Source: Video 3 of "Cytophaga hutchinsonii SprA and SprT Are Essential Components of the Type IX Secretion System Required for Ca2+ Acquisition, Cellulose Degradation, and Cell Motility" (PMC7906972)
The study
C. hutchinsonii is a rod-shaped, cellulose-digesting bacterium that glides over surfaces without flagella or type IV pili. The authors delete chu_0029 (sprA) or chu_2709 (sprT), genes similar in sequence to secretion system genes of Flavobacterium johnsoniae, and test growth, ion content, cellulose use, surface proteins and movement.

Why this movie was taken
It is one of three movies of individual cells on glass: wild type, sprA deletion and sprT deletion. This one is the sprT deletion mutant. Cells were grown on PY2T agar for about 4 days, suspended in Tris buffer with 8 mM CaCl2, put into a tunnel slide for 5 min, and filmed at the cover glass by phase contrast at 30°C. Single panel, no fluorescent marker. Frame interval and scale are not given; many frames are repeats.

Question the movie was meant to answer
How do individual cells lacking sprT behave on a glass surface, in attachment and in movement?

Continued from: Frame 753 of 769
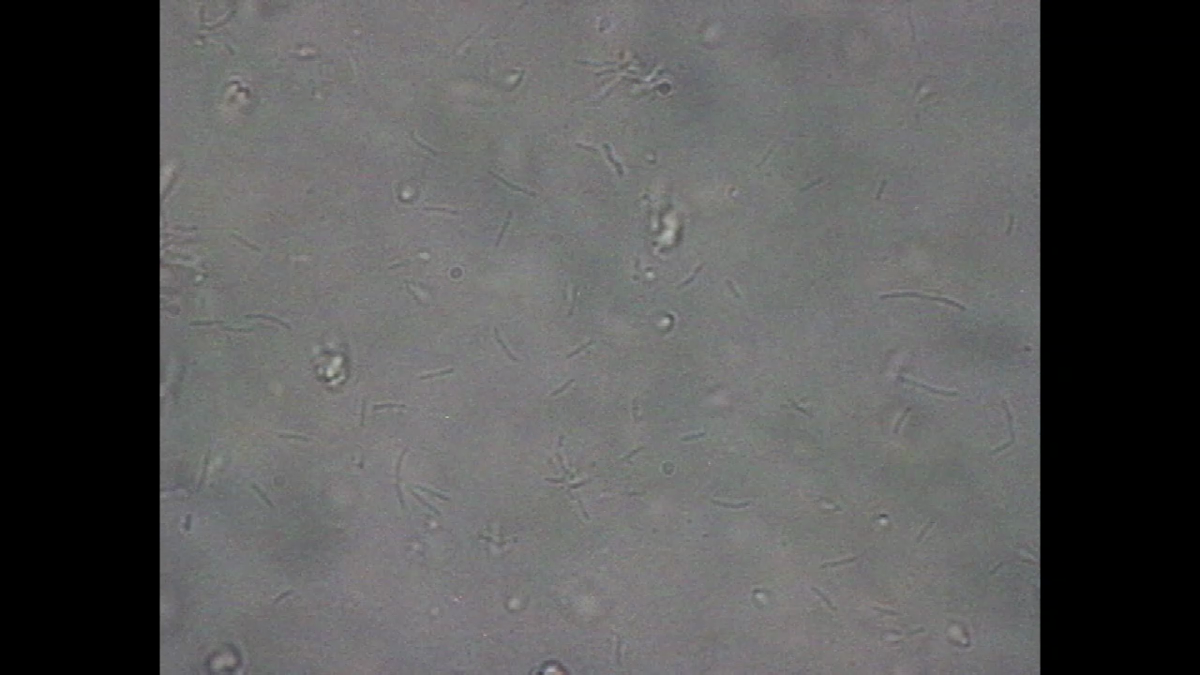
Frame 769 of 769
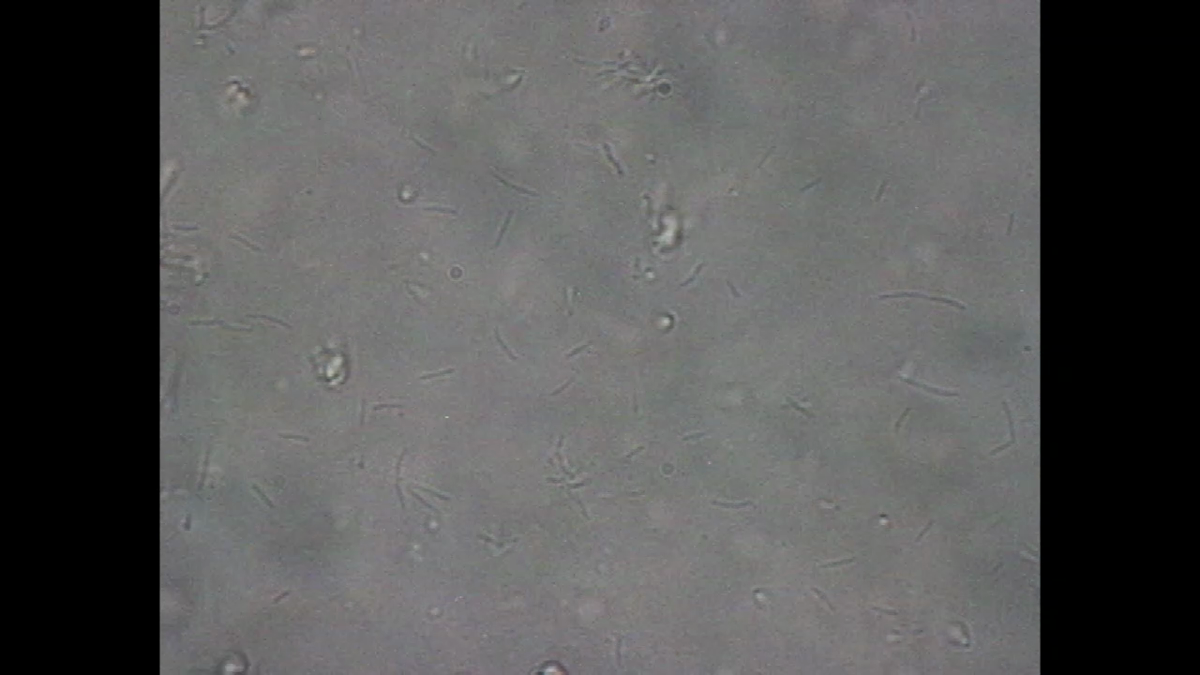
The *sprT* mutant cells end the movie as they began, held to the glass and not gliding. The long curved cells, the bent pair near the right edge, the crossed group, the star-shaped clusters and most single rods keep their sites and angles. The cell that landed left of centre is also still there, unmoved since it settled.

The body beside the lower long curved cell stays at that cell's end, still blurred. This slightly favours loose capture over chance passage, though the interval is short. The pale body right of the central cluster drifts a little farther right past stationary rods, as a suspended cell or particle would.

The movie therefore shows that attachment persists without visible propulsion. A secretion defect that leaves the motor without mobile adhesins could explain this, but a stalled motor or lost proton gradient would look the same.

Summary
In *Flavobacterium johnsoniae*, a type IX secretion system exports adhesins that a proton-powered motor moves along the cell surface. When these adhesins grip glass, the cell glides. Here, *sprT* mutants of *C. hutchinsonii* are already at the glass in frame 1, as single rods, long curved cells and star-shaped clusters. Of 66 rod-like objects outlined at the start, 54 still match at the end within a tenth of a rod length, and none of the others is a rod displaced along its axis. Blurred bodies drift in the liquid meanwhile, so real attachment probably holds the rods. A minority are loosely held: the slender upper-left cell fades and returns repeatedly, then stays faint, and a small wedge-shaped body left of centre makes a lasting quarter turn between frames 251 and 267. Cells also still arrive. A suspended body lands left of centre at about frames 357 to 365 and remains to the end, and others appear at the left edge from about frame 299. The mutant therefore grips glass without visible propulsion. Elapsed time is unknown because no frame interval is given.

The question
The movie answers clearly for movement and partly for attachment. Cells lacking *sprT* attach to glass and do not visibly glide. The companion movies support this: by the same matching, only 27 of 66 wild-type objects stay in place, and many wild-type rods travel beyond their own length, whereas 30 of 31 *sprA* mutant objects stay put. Loss of gliding thus goes with loss of either gene. Attachment strength and the fraction of cells that stick are not measured, since no known flow is applied and cells that never reached the glass are not counted. Very slow gliding is not excluded. Complementation is needed to tie the stall to *sprT* alone, and missing adhesins remain an inference.

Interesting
1. A cell is apparently captured during the movie. A blurred body sharpens at about frame 365 into a bright spot with a short dark segment, and by about frame 500 the segment has grown into a longer rod without either end moving, as a cell settling flatter would. New attachment may therefore not need SprT-dependent export. In *F. johnsoniae*, one motor mutant (GldL E49A) fails to adhere to glass while another (E59A) adheres but does not glide (PMC8986121); the *sprT* mutant resembles the second. Confidence is moderate for capture, low for mechanism. Tracking labelled cells through a wash would test binding.

2. Grip differs between cells. Most rods keep their site and angle, but the upper-left cell fades in and out at one site and the wedge-shaped body turns in place. Contacts may be few or confined to one pole in these cells. Confidence is moderate, because overlying bodies can mimic tilting. Total internal reflection imaging of membrane-labelled cells under increasing flow would help.

3. One suspended body can be followed almost continuously from frame 1, left of the long curved cells, until it reaches the end of the lower one at about frame 690 and lingers there to frame 769. It wanders about five short-rod lengths in all, tumbling, past rods that do not shift. Diffusion or weak flow can thus bring cells together without gliding, which might also help explain the star-shaped clusters, though these are present from the start. Confidence is low that it is bound. Comparing cluster frequency with wild type would test whether gliding normally disperses cells.

